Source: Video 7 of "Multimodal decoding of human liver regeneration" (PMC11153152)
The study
The authors examine how the liver responds to acute injury, using human tissue and mice given an acetaminophen (APAP) overdose, which kills hepatocytes around the central veins.

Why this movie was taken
To watch hepatocytes near the injury in a living, anaesthetised mouse. Hepatocytes carry cytoplasmic tdTomato (red), switched on by hepatocyte-specific Cre; other cells are unlabelled. Single panel, multiphoton imaging through the exposed liver surface, in the 36-42 h window after APAP; the caption calls it a magnified part of a larger field. Methods give z-stacks of 40-50 µm every 10 min for 6 h. The printed clock reads 0:00:00 in the first frame and 0:29:55 in the last usable one; whether playback repeats is unclear. "Necrotic region" and white arrowheads were added by the authors. Printed scale bar 10 µm.

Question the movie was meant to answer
What, if anything, do hepatocytes bordering the necrotic region do over time, and does that region change?

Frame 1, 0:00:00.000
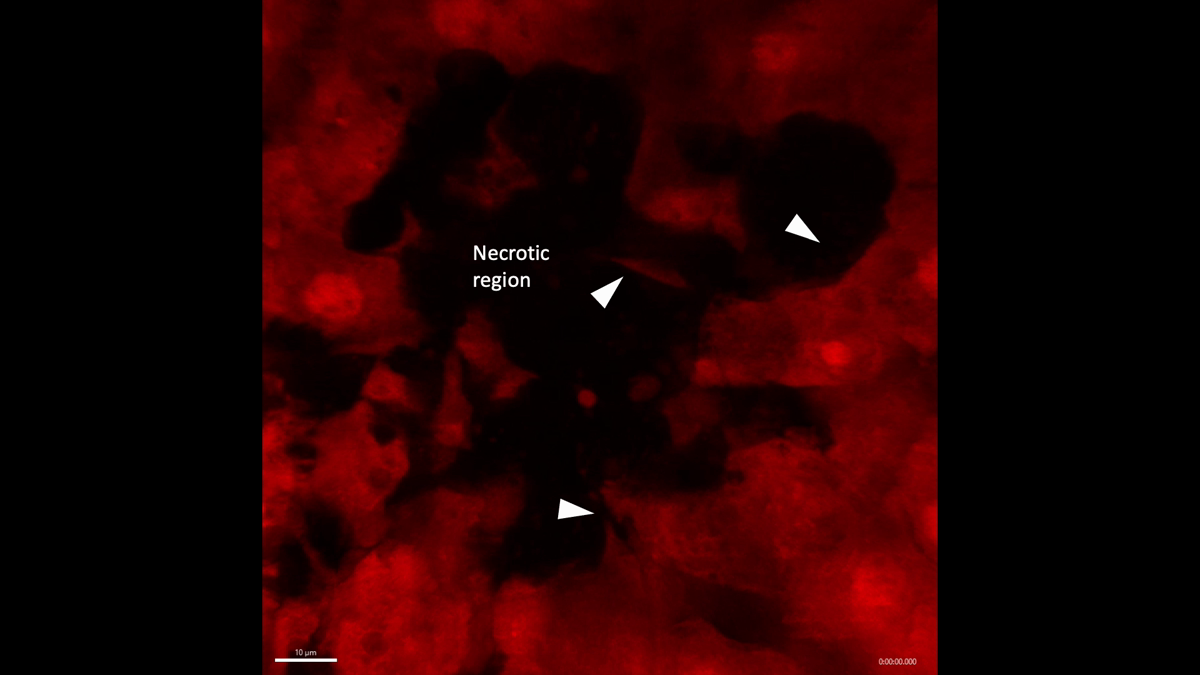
Hepatocytes normally form plates of tightly joined, polygonal cells that secrete bile into canaliculi between them and exchange with blood across sinusoids. Those around the central vein carry the most CYP2E1, which turns acetaminophen into NAPQI. Once glutathione runs out, NAPQI damages mitochondrial proteins and the cells die by necrosis. Healing must both replace cells and close the gap; proliferation is well known, and this movie asks whether surviving border hepatocytes also move or reshape.

About a day and a half after the overdose, a lesion roughly 50 µm across, a few hepatocytes wide, interrupts the labelled tissue. Dying hepatocytes probably leaked their tdTomato as their membranes failed. The unlabelled space need not be empty: dead-cell remains, immune cells, endothelium and blood would all be invisible. The rounded gap to one side, about 20 µm wide, could be a lost hepatocyte or a vessel.

Hepatocytes farther out still form a nearly continuous sheet, but several at the border have lost their polygonal form, tapering to points or narrow necks facing the lesion. A thin tdTomato-positive strand lies within it, beside small round bodies that could be cell fragments or processes cut in cross-section. One frame cannot separate advancing protrusions from remnants of dying cells; movement will.

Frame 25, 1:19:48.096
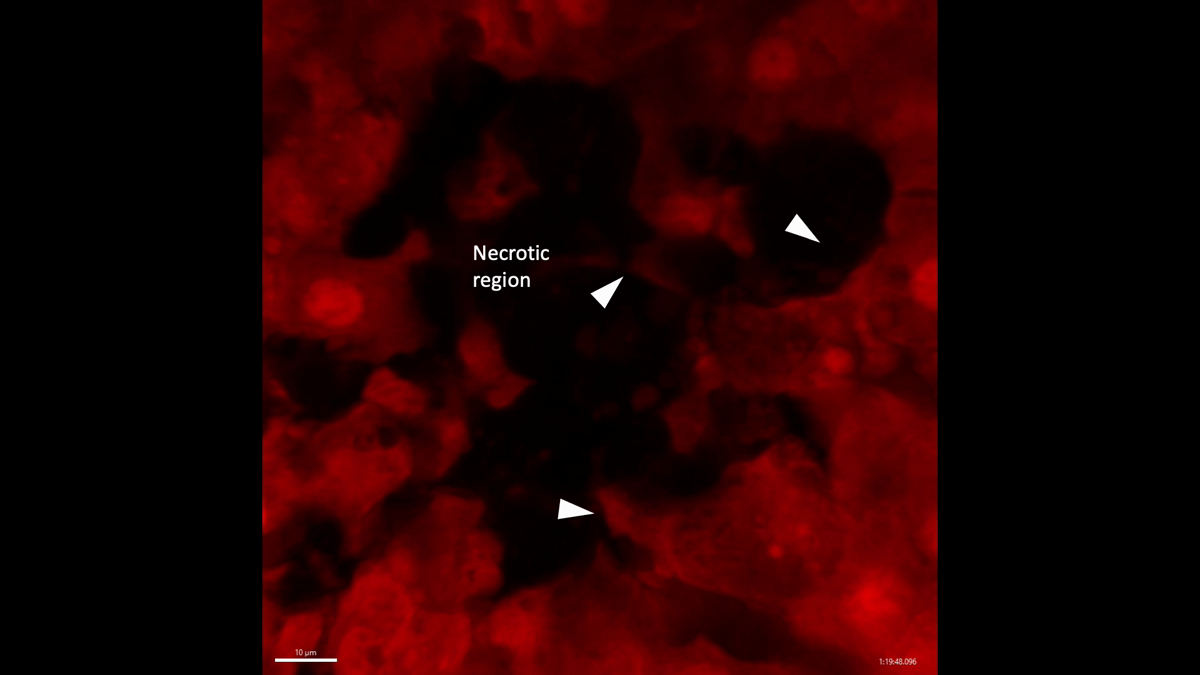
Over 80 minutes, the border hepatocytes reshape locally, but the lesion stays open. The clearest lasting change is beside the lowest arrowhead, where a hepatocyte shows a pointed tip within about 20 minutes, then keeps it as it broadens and brightens. That persistence favours a living, remodelling edge, probably driven by actin, over a passive remnant. Across the lesion, the slender tapering cell loses its thin end and by the last time point appears continuous with its larger neighbour, while dim tdTomato partly occupies a cleft on the opposite border.

Advance is not uniform: the hepatocyte below the slender cell pulls back its upper corner, then bulges lower down. The central strand, about 13 µm long at first, gains a dim extension past the arrowhead tip between 0:30 and 1:00. By 1:20 it is two structures: a broader, faint patch on one side, and on the other a line that now forms the lower margin of the hepatocyte at the middle arrowhead. It is therefore probably a cell edge coming into view, not a process crossing the lesion. The rounded gap also persists. Nuclei and an island inside the lesion fade and sharpen between time points, so depth drift could explain some apparent filling, especially the late changes.

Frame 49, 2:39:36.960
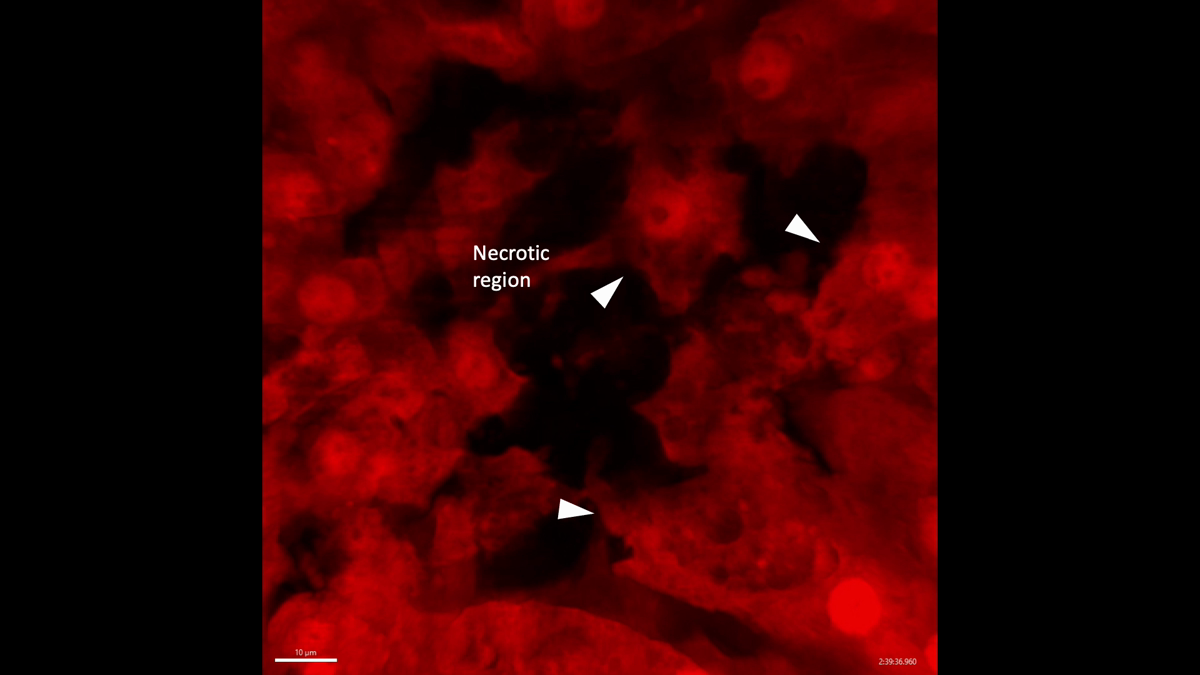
The border hepatocytes now close on the lesion from several sides, breaking its broad opening into smaller pockets. The hepatocyte beside the middle arrowhead widens into the lesion. A tdTomato-positive strand on the other side of that arrowhead brightens, stays apart from it across a thin dark gap until about 2:10, and meets its edge by 2:40, so the strand is probably the edge of a separate cell. At the lower border, scattered tdTomato-positive bodies give way to a broad, granular patch, either a spreading edge or another cell entering the plane. A neighbour with a visible nucleus encroaches on the rounded gap at the upper arrowhead, leaving it smaller and irregular. The pointed hepatocyte on the opposite side barely advances.

Such broad, cell-by-cell reshaping fits spreading or migration, probably using actin protrusion and new adhesions, and no division is evident. But many nuclei and a vessel-like channel sharpen together between about 1:40 and 2:00. In the wider view of the same recording (Supplementary Video 6), nuclei far from any lesion change in the same interval, so changing depth likely exaggerates the closure. Slower narrowing before and after that step is better evidence for movement.

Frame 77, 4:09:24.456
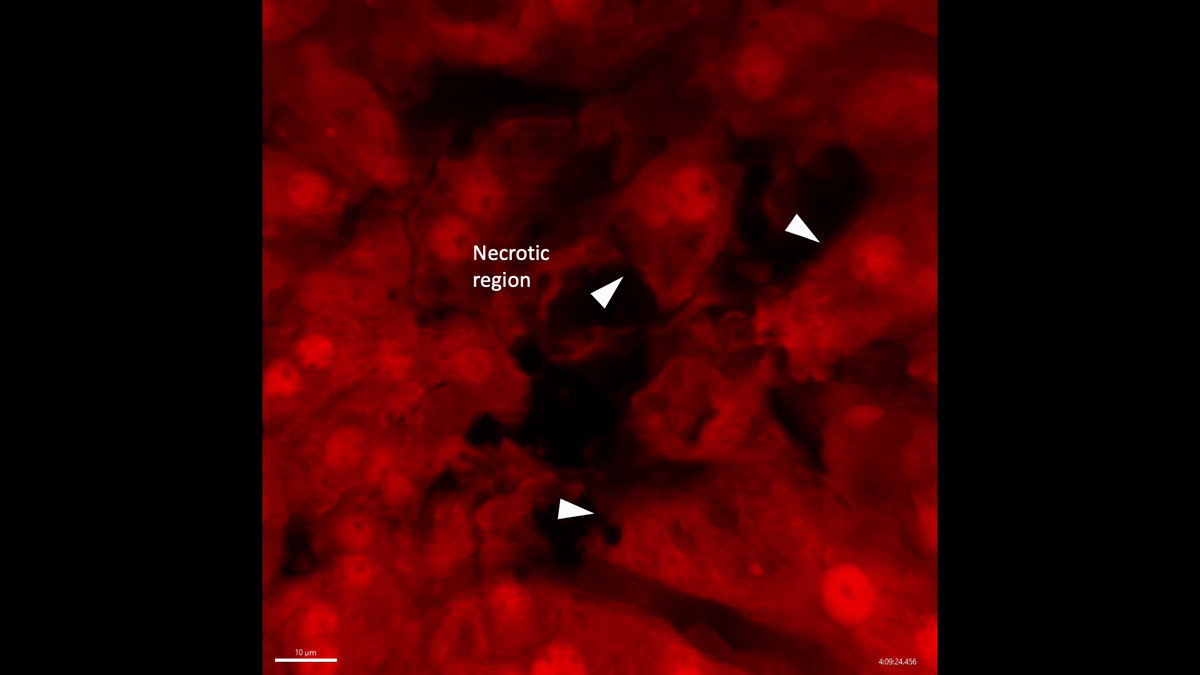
The hepatocyte at the upper arrowhead now gives the best evidence for active border movement, because its nucleus stays in view while its edge changes and advances. Between 2:40 and 3:10 its tip reaches from about 17 to 21 µm away from its own nucleus, then holds near there. Its lesion-facing front is rounded, then pointed, then broad and lobed, and it ends as a bright, ragged margin with small knobs. Extension and remodelling within 10 to 30 minutes fit protrusion, probably actin-driven, though blebbing from injury could also make knobs. By 3:59 its tip meets a ring-like body about 6-7 µm wide, lying where a granular hepatocyte profile has faded. It may be a remnant of that cell or a phagocyte carrying tdTomato; no uptake is seen.

The lesion core shrinks to roughly 20 µm, the strand-bounded pocket above it persists, and the pocket by the lowest arrowhead contracts. The middle hepatocyte becomes a smooth wedge. Most of this filling appears between 2:59 and 3:29, when new nuclei and dark cell-cell seams, possibly canaliculi, also enter view, so depth drift again inflates it. Afterwards the core narrows only slightly and the rounded gap remains open. Closure is therefore incomplete, and no division is evident.

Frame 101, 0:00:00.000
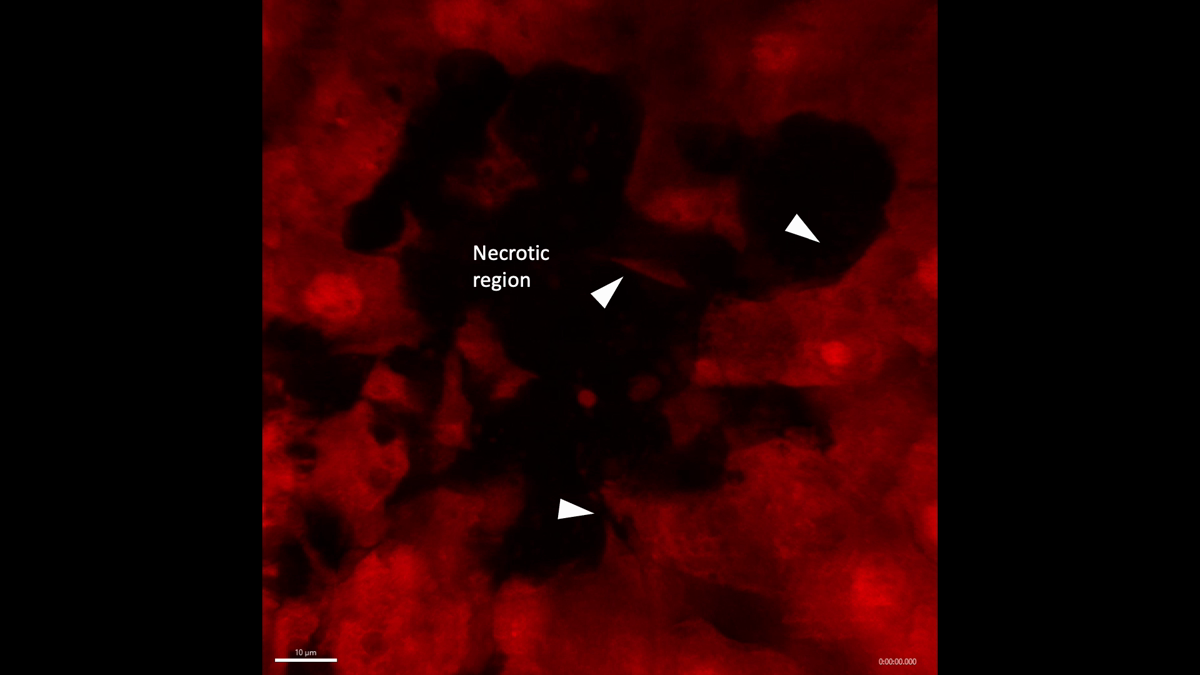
Closure has stalled by the end of the recording. After a last small step between 4:09 and 4:19, the lesion core stays about 20 µm across to 5:19, and the pockets beside the middle and lowest arrowheads persist. The clock then returns to zero because the movie replays, so the lesion has not reopened.

The hepatocyte at the upper arrowhead is the exception. Knobs along its lower margin give way by 4:39 to a thin process about 4 µm long, which stays attached through 5:19, while the front smooths into a bright, broad edge by 4:59 without clear net advance. A process that lasts 40 minutes fits a retraction fibre or stable filopodium better than a bleb, though the two cannot be told apart without an actin marker. The ring-like body beside the tip dims after 4:39, but a rounded outline remains at 4:59, and no engulfment is visible.

Set against the replayed start, a continuous nucleated sheet now occupies space where slivers of cells stood. Without visible division, spreading alone hardly explains so many new nuclei; hepatocytes arriving from other depths, or a shifted plane, must contribute. Dark intercellular seams persist, possibly canaliculi.

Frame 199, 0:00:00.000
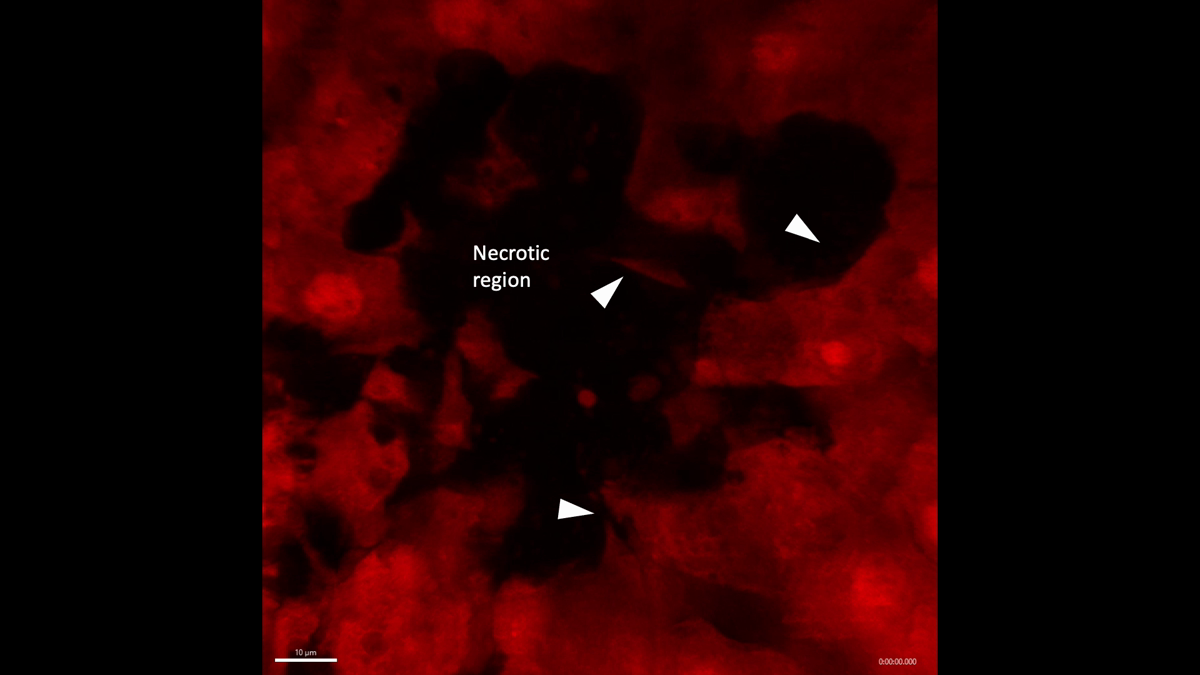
The lesion has not reopened: the recording replays and returns to its first time point, so this pass adds no new biological time and is not an independent repeat. It does clarify how the border changes.

Hepatocytes on the side opposite the upper arrowhead stay separate at 0:50, join across a cleft by 1:40, and by 3:30 form a continuous sheet with many nuclei. The pointed cell facing the lesion shows a nucleus with nucleoli by 2:00. My first note read such slivers as cells that had lost their polygonal form; some were probably only the edges of intact hepatocytes cut by the imaging plane.

Two nuclei in the surrounding tissue remain recognisable through at least 4:30, so net depth drift there was probably limited to about a nuclear diameter. In the wider view of the same recording (Supplementary Video 6), however, nuclei far from the lesion come and go about as fast as those beside it, so drift affects the whole field and could expose new cell bodies. Hepatocyte spreading or migration remains plausible. The movie supports active border remodelling and partial narrowing, not a measured closure rate.

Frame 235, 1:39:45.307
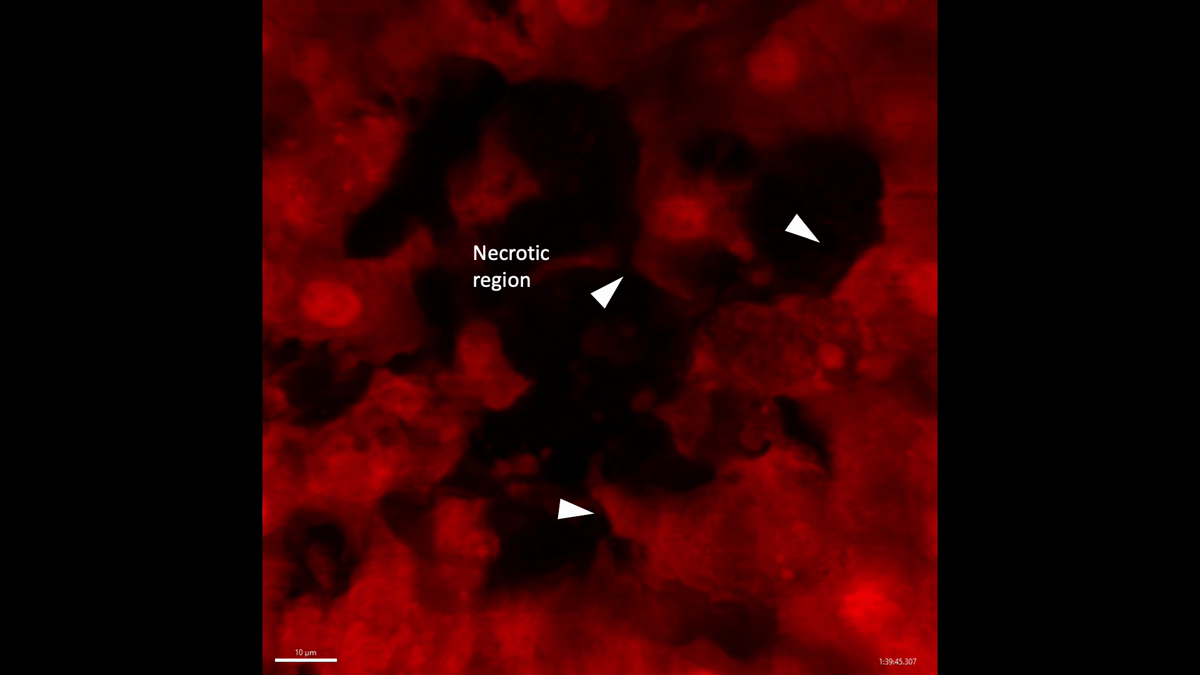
This is another replay, so it adds no new biological time, but it separates two phases of border change. In the first 20 minutes the slender cell, the pointed cell and the island inside the lesion all dim or shrink together, and the island and pointed cell recover by 0:50. That shared reversal fits a shift in focus better than hepatocytes retracting.

From 0:50 to 1:40 the change runs one way. The slender cell merges with its neighbour, tdTomato-positive cytoplasm fills much of the cleft below the upper arrowhead, and small bodies gather above the lowest arrowhead. A hepatocyte beside that pocket shows a rounded, knobby front that draws back by about 2 µm at 1:40. Hepatocyte spreading is plausible, although cells entering from other depths remain possible.

The strand at the middle arrowhead resolves into two structures. By 1:40 its original stretch is the lower margin of the middle hepatocyte, while a broader strand has grown brighter on the other side of the arrowhead tip, with a dark gap of about 2 µm between them. They are probably the facing edges of two cells.

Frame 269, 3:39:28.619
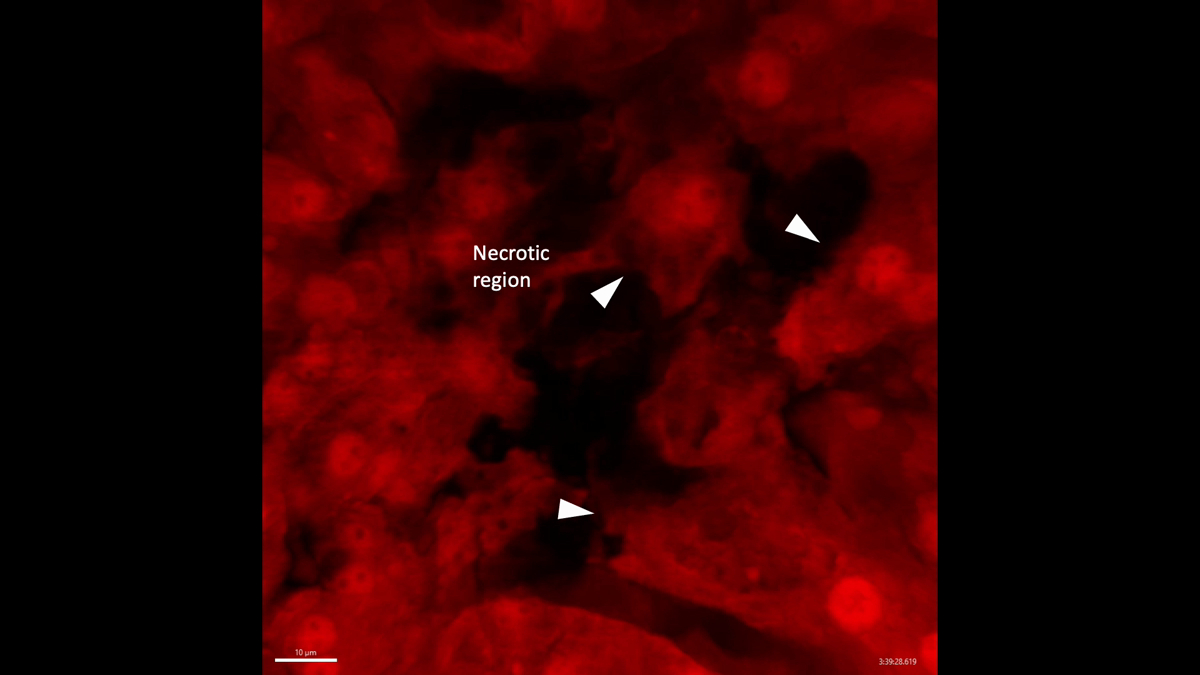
Still in replay, the border fills unevenly, and in one place it opens. The pointed hepatocyte shows its nucleus by 2:00, but its tip hardly moves through 3:00, then becomes blunter. Meanwhile the cleft below it narrows to a persistent round pocket of about 6 µm, as scattered bodies near the lowest arrowhead give way to a ragged lobe, then a broader granular patch. Spreading by hepatocytes could do this. Nearby spaces instead brighten in place, without a visible advancing edge, and nuclei with dark nucleoli appear by 3:30. That fits whole cells entering the plane better than protrusion.

Below the upper arrowhead, a rounded, granular tdTomato-positive profile about 16 µm wide at 2:10 dims and narrows to about 13 µm by 3:20, with irregular dark space around it by 2:50. It may be a dying cell losing cytoplasm, or one leaving focus. Over the same period the hepatocyte at that arrowhead extends its front about 4 µm farther from its own nucleus, mostly between 2:40 and 3:10. Gain and loss thus lie side by side, and net narrowing is not uniform advance.

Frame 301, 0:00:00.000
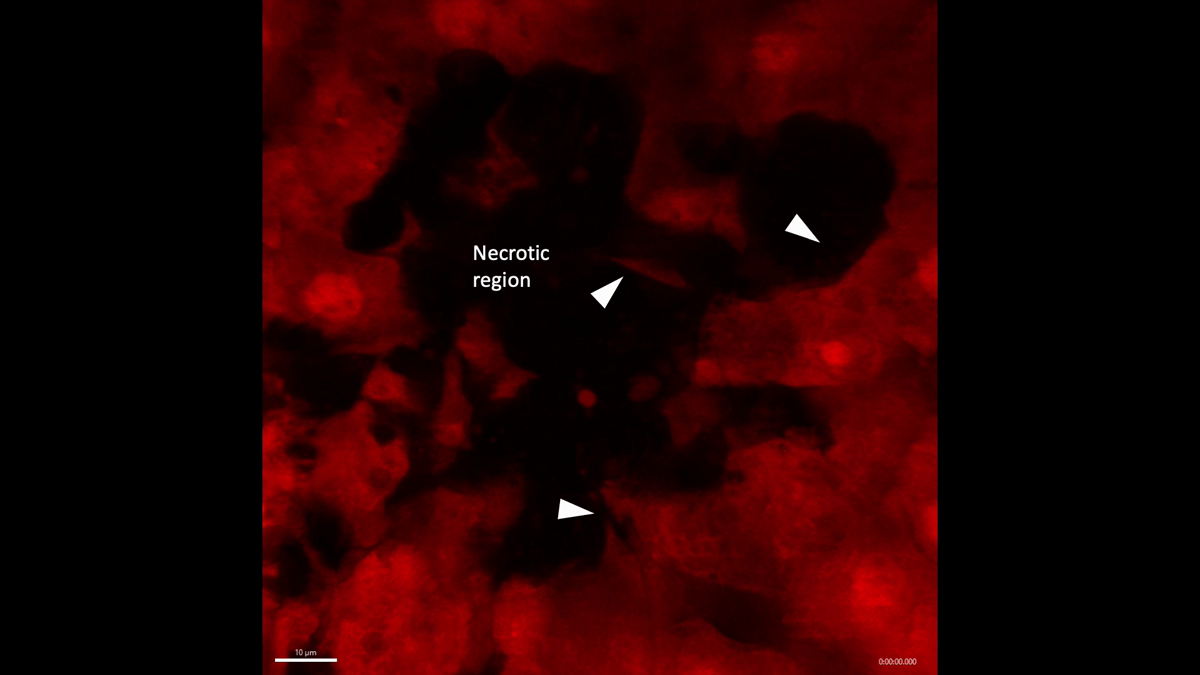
The hepatocytes beside the lesion now look like a settled epithelium rather than an advancing front, although this is still replayed time. Between 3:49 and 4:19 dark seams about 1 µm wide and many nuclei with nucleoli sharpen together, so a change of plane probably revealed them. The seams then keep their paths through 5:09, which suggests stable cell-cell contacts, with bile canaliculi or widened intercellular spaces between them. The lesion core stays near 20 µm while the pocket by the lowest arrowhead narrows, mostly by 4:19.

The hepatocyte at the upper arrowhead keeps remodelling. A ring-like body lies beside its tip through 4:39 and persists more faintly to at least 4:59. From 4:39 a thin process hangs from the cell's lower margin, and by 4:49 small tdTomato-positive bodies lie in the cleft on that side. These could be shed blebs, debris or material inside phagocytes; no transfer is traceable. From 4:19 a dim tdTomato-positive profile partly occupies the rounded gap, so that space is no longer simply empty. The return to zero is replay, not reopening.

